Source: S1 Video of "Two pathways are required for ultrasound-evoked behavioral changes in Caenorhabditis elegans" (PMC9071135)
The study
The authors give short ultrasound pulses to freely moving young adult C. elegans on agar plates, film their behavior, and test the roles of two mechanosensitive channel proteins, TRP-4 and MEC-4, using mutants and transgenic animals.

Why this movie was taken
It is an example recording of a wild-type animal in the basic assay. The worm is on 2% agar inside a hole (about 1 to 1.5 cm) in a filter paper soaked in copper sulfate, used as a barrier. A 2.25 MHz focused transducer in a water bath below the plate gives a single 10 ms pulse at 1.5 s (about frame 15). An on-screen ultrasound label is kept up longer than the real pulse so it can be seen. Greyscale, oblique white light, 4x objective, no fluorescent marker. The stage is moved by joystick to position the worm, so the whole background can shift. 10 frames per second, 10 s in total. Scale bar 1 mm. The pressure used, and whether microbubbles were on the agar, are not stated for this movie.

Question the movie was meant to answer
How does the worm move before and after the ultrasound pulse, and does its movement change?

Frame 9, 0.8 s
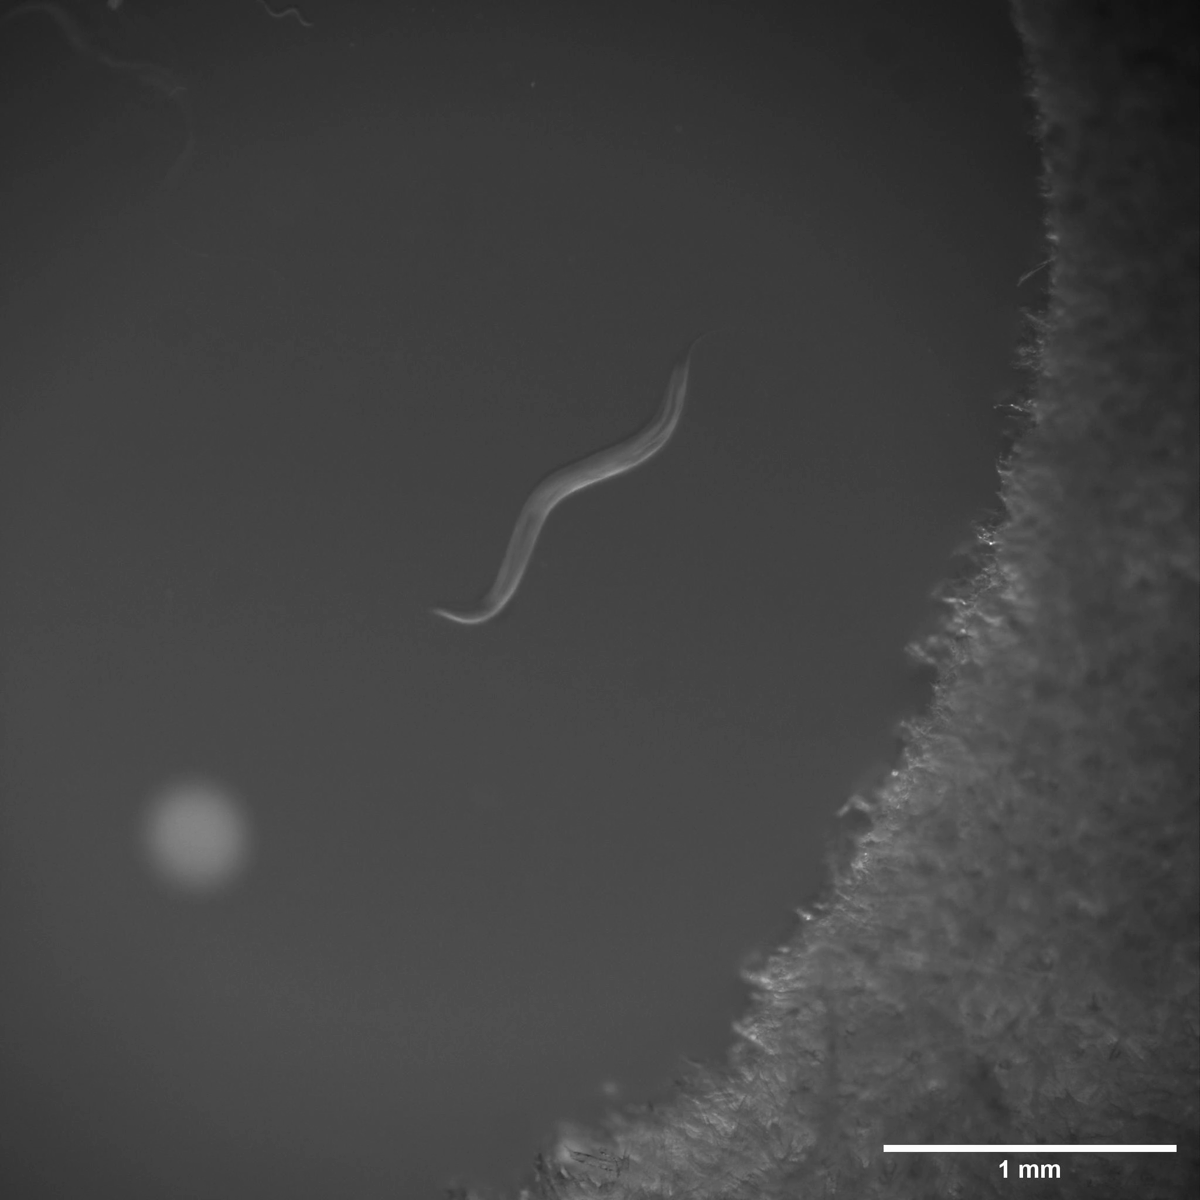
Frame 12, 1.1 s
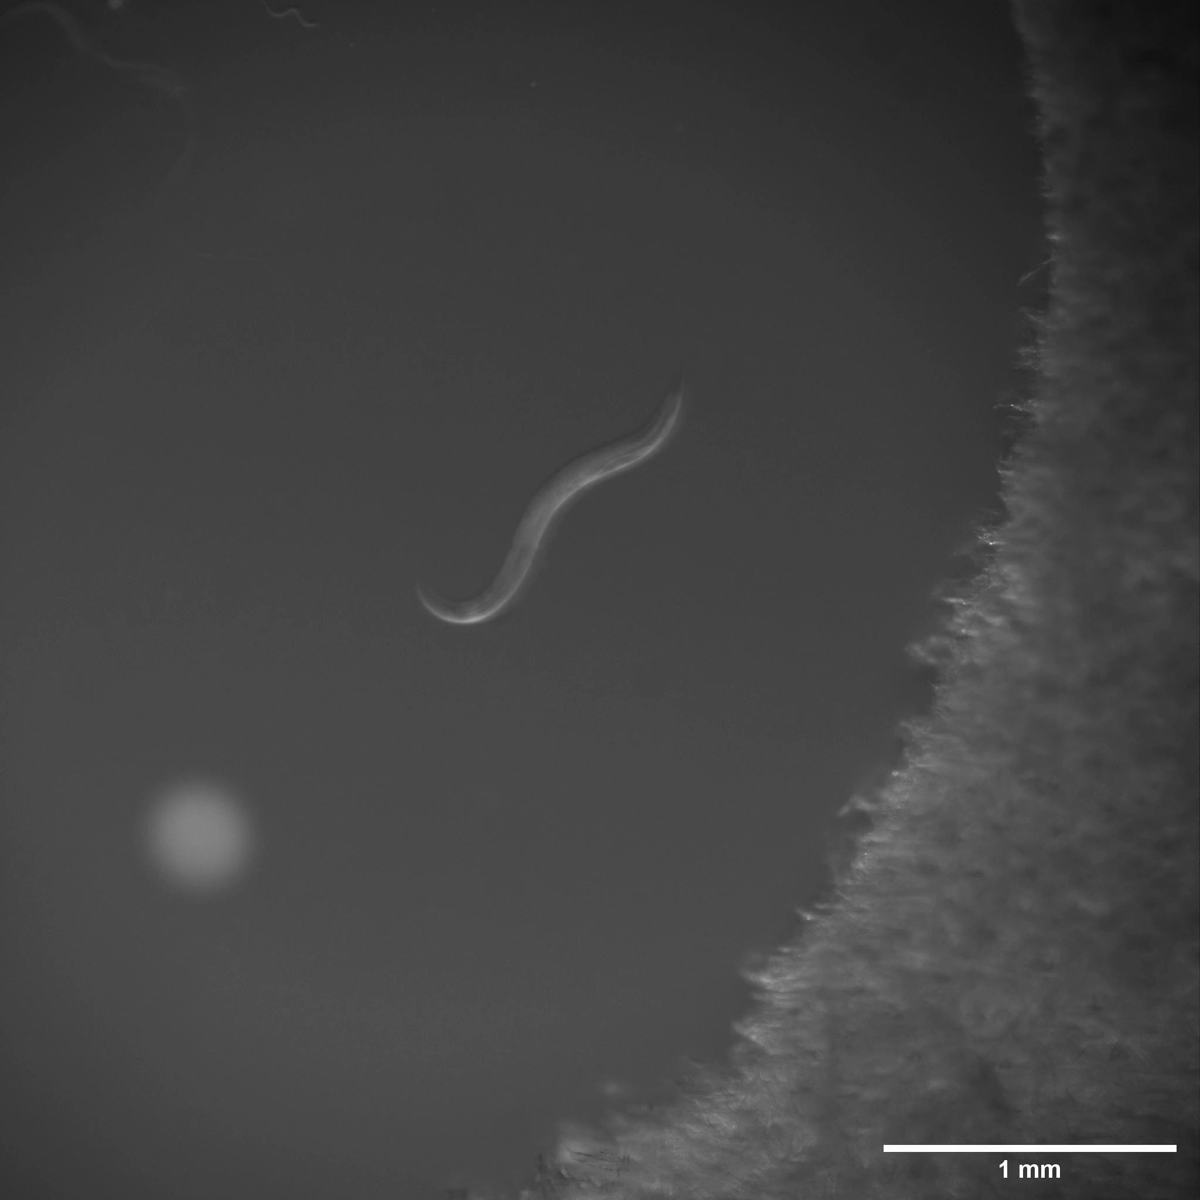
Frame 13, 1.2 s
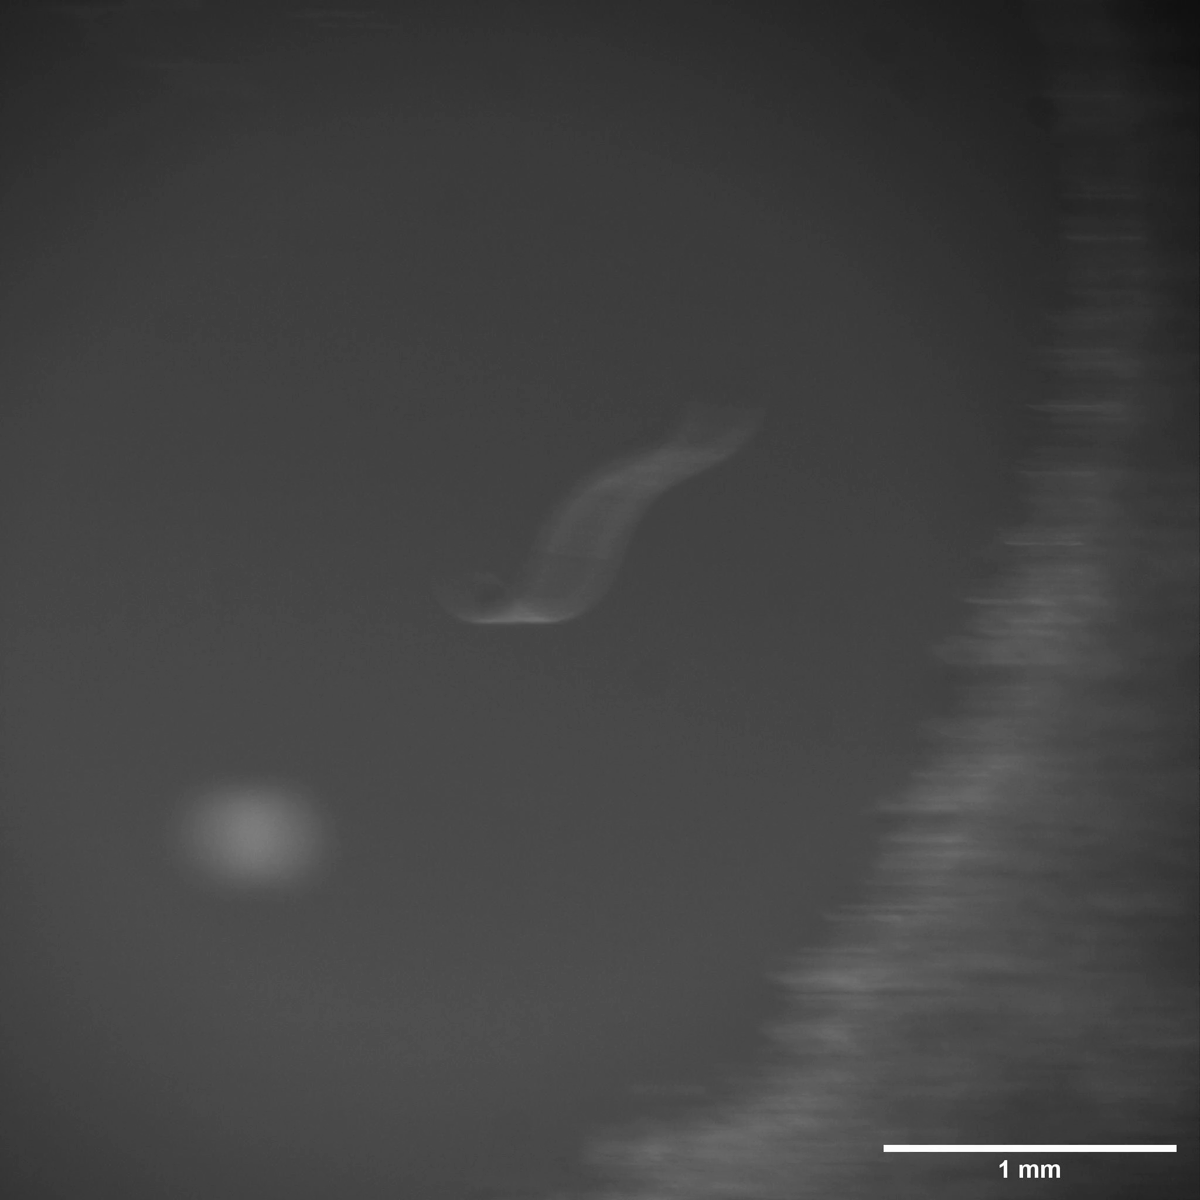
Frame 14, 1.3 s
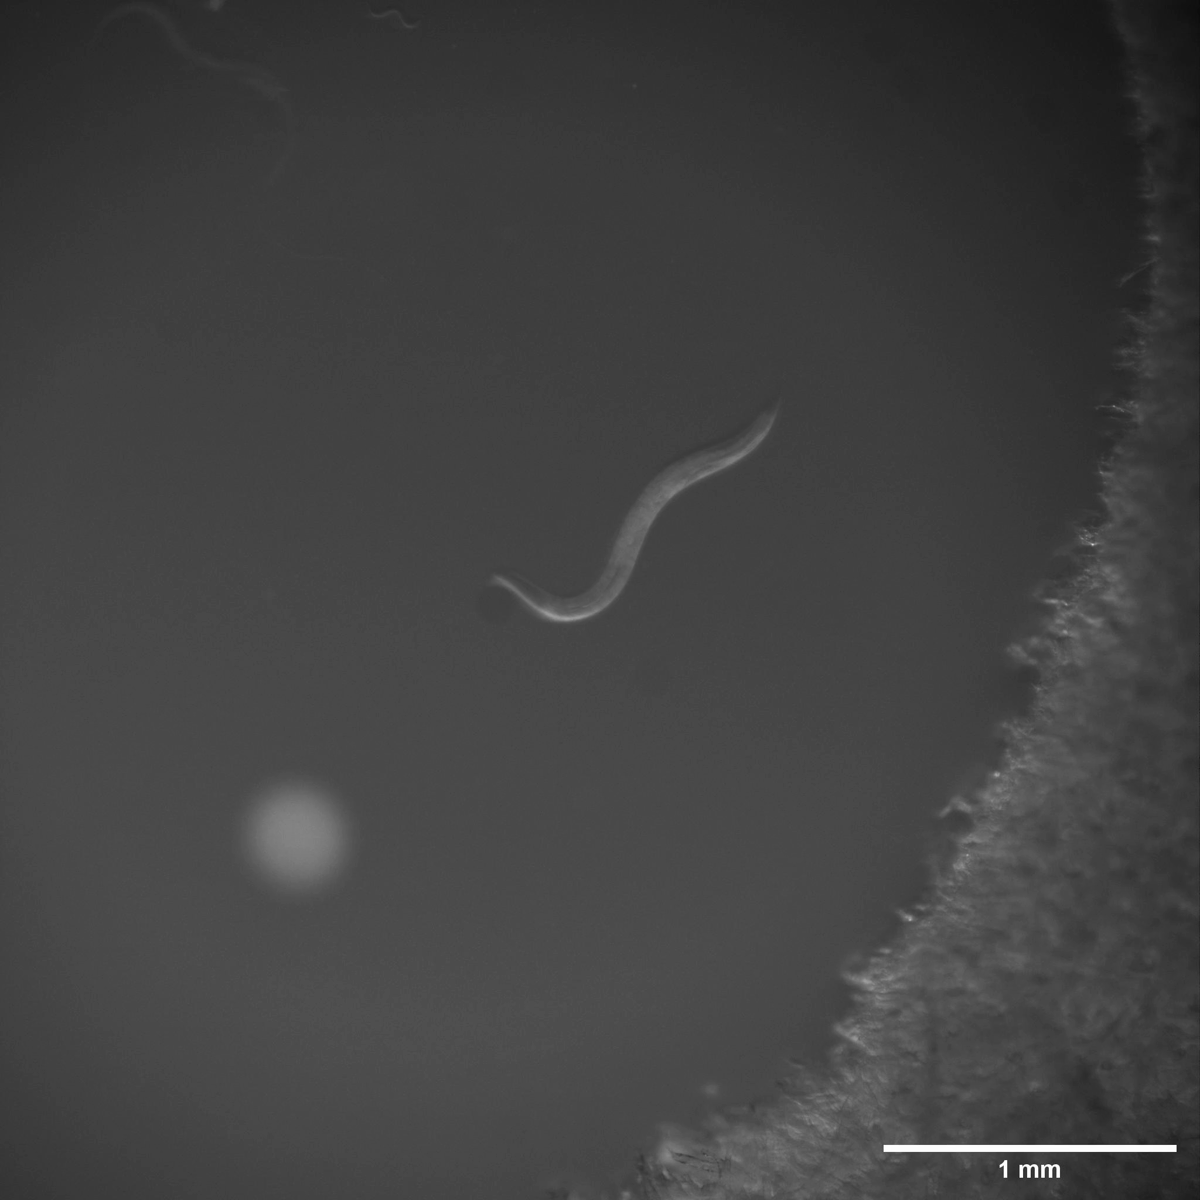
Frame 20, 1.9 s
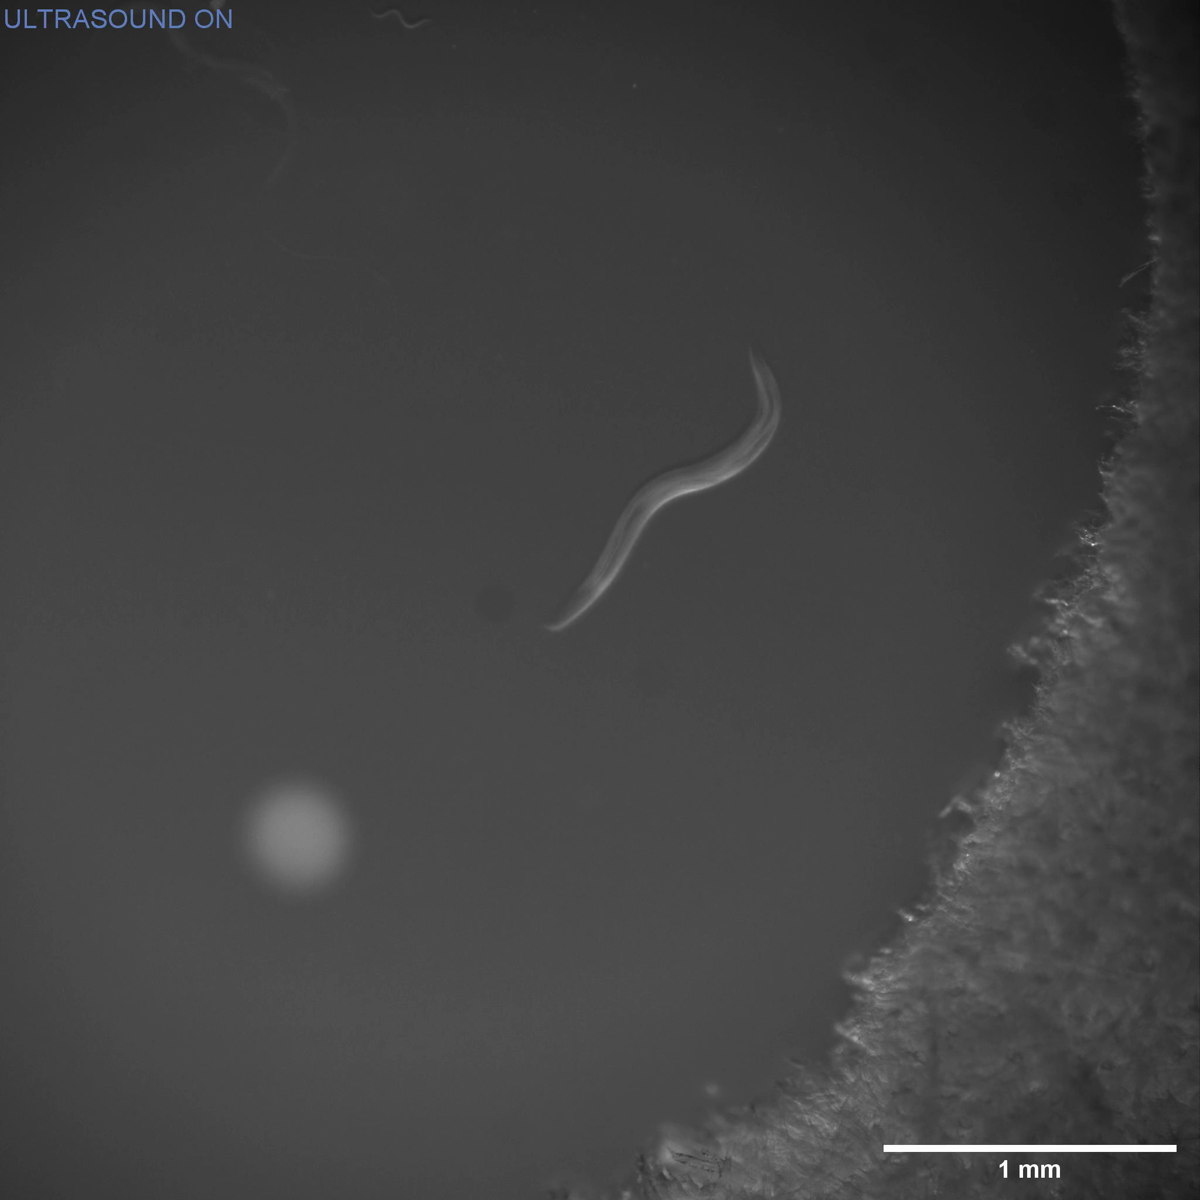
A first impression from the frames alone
Forward crawling stops and becomes fast backward crawling around the pulse. The frames show forward sliding fall to almost nothing between 1.3 and 1.5 s. Active backward movement follows from 1.5-1.6 s, with tail bends running toward the head and an opening speed near 0.6 mm/s, above any forward speed before it. The backing far outlasts a 10 ms pulse, so it is a changed motor program rather than a passive push, and the plate and paper do not visibly move at the label. From established knowledge this is a switch from B-type to A-type motor drive. That ultrasound triggered it is an inference from timing in one trial.

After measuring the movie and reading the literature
Worm stops, then backs up around ultrasound
In one worm, forward crawling stalls and becomes active backward crawling 0.1-0.2 s after the ultrasound label appears, which is the response the movie was made to show, although the body had already stopped in the last interval before the label.

What cannot be tested comes first. There is one animal, one pulse and one movie, with no sham and no stage-move-only trial, so cause is inferred. The one timing test available went against the simplest story: the body stops before the label appears.

The reversal itself is real. The worm crawls head-first while the experimenter twice moves the stage. With that motion removed, 11 of 11 intervals before frame 14 are forward, by body speed and by the direction of the bending wave. Frames 14-16 are a standstill (mean -0.003 mm/s, within 0.04 of zero at all four thresholds). Then 23 of 23 intervals from frame 16 to 39 are backward by both measures, opening at about 0.5 mm/s. The bending wave now travels toward the head and the background is still from the label on. This is active backing, not a push by a 10 ms pulse.

Two parts of the first reading are too strong. The opening backing is faster than the crawl just before it, but single forward intervals reach about 0.6 mm/s, so it is not above every earlier speed. And the stop does not follow the label: it is complete in interval 14-15, directly after a 0.34 mm stage move, while the head still swings. An equal earlier move did not stop the worm, though one interval after it was slower. The same worm also stalls at frames 40-43 with no stimulus, so a brief stall may mean little. A label one frame late would also explain it.

The best explanation, at about 72%, is the one the movie was made to show. Its legend says this worm makes a large reversal in response to ultrasound, and the abstract reports the response. Fig 2A shows wild-type large reversals rising steeply with pressure without microbubbles, which stage handling would not produce. With microbubbles the relation is not monotonic in Fig 2B and falls in Fig 3A, and this movie's condition is not stated, so the argument is partial. The mec-4 data do not separate ultrasound from a jolt, since MEC-4 also serves touch.

The nearest earlier paper, PMC4571289, describes an immediate reversal and omega bend to head-focused ultrasound with microbubbles. I have opened every figure and every reviewer file of the source; none plots speed or mentions a halt before the pulse.

The B-type to A-type motor switch is textbook knowledge and untested here. The finding is the paper's stated result and scores low. What is left is one worm's stop one interval before the label.

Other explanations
Stage move acting as a tap (about 17% for the reversal). For: a 0.34 mm move ends at frame 14, just before the halt; the first move was followed by a lower speed in one interval (8-9, 0.15-0.28 at 3 of 4 thresholds); no stage control is reported; mec-4 mutants are touch-defective (established knowledge), so they do not separate the two. Against: 1 of 1 earlier move of equal length did not stop or reverse the worm (frames 9-12 forward at about 0.3 mm/s); pressure dependence without microbubbles. Test needed: stage moves without ultrasound; cannot be run.
Spontaneous reversal (about 10%). For: the stop precedes the label, and the same worm stalls without a stimulus at frames 40-43. Against: tight timing; turn initiation is quoted at about 0.03 Hz in a check, about 1% chance per 0.3 s (rough, turns are not reversals, conditions differ, and the example was selected). Test needed: sham pulses; cannot be run.
Passive push or stage/splice artefact (under 1%). Test run: body wave reverses and background is static.
For the stop alone: an ordinary pause during a head swing, the stage move, or a label about one frame late; not separable at 10 frames/s.

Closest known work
Nearest: PMC9071135 (source; opened, full text): same movie, same event, reported as an event frequency; no kinematics.
PMC4571289 (opened in passages; 2015, same laboratory): ultrasound at the head with microbubbles makes the worm 'immediately' reverse and then make an omega bend; reports animals as insensitive to low pressure without microbubbles; scored by event class.
PMC7873291 (review, opened in passages): summarises Zhou et al. 2017, reversal to 28.11 MHz surface acoustic waves with ASH calcium transients; different device and frequency.
PMC3703451 (opened in passages): heat at the head gives reversal, at midbody sometimes a pause; different stimulus.
PMC3750945 (opened in passages): tap withdrawal and AVA/AVD in backing; background to the stage rival.
PMC8827482 (opened in passages): optogenetic touch reversals; source of the turn rate.
Left as new: only the n = 1 detail that the body stops one interval before the label.

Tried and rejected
Template matching of body texture failed its positive control: it missed the visible crawling in both directions (aperture problem), so its speeds were discarded.
Frame-to-frame registration across the fast stage moves underestimated the shift, and one paper region locked on a wrong match; replaced by direct registration of the lower-right paper and the stage-bound blurred spot.
A first robustness run gave no output; redone as a check and extended to frames 34-61 in a check.
Frames 7 and 13 are motion-blurred and excluded. Midlines after about 7 s were not used. High thresholds clip body tips in frames 1-6 and in some intervals at 41-43 and 47-51.
My earlier statement that pressure dependence is a strong general argument against stage handling was narrowed after opening Fig 3: it holds for WT without microbubbles only.

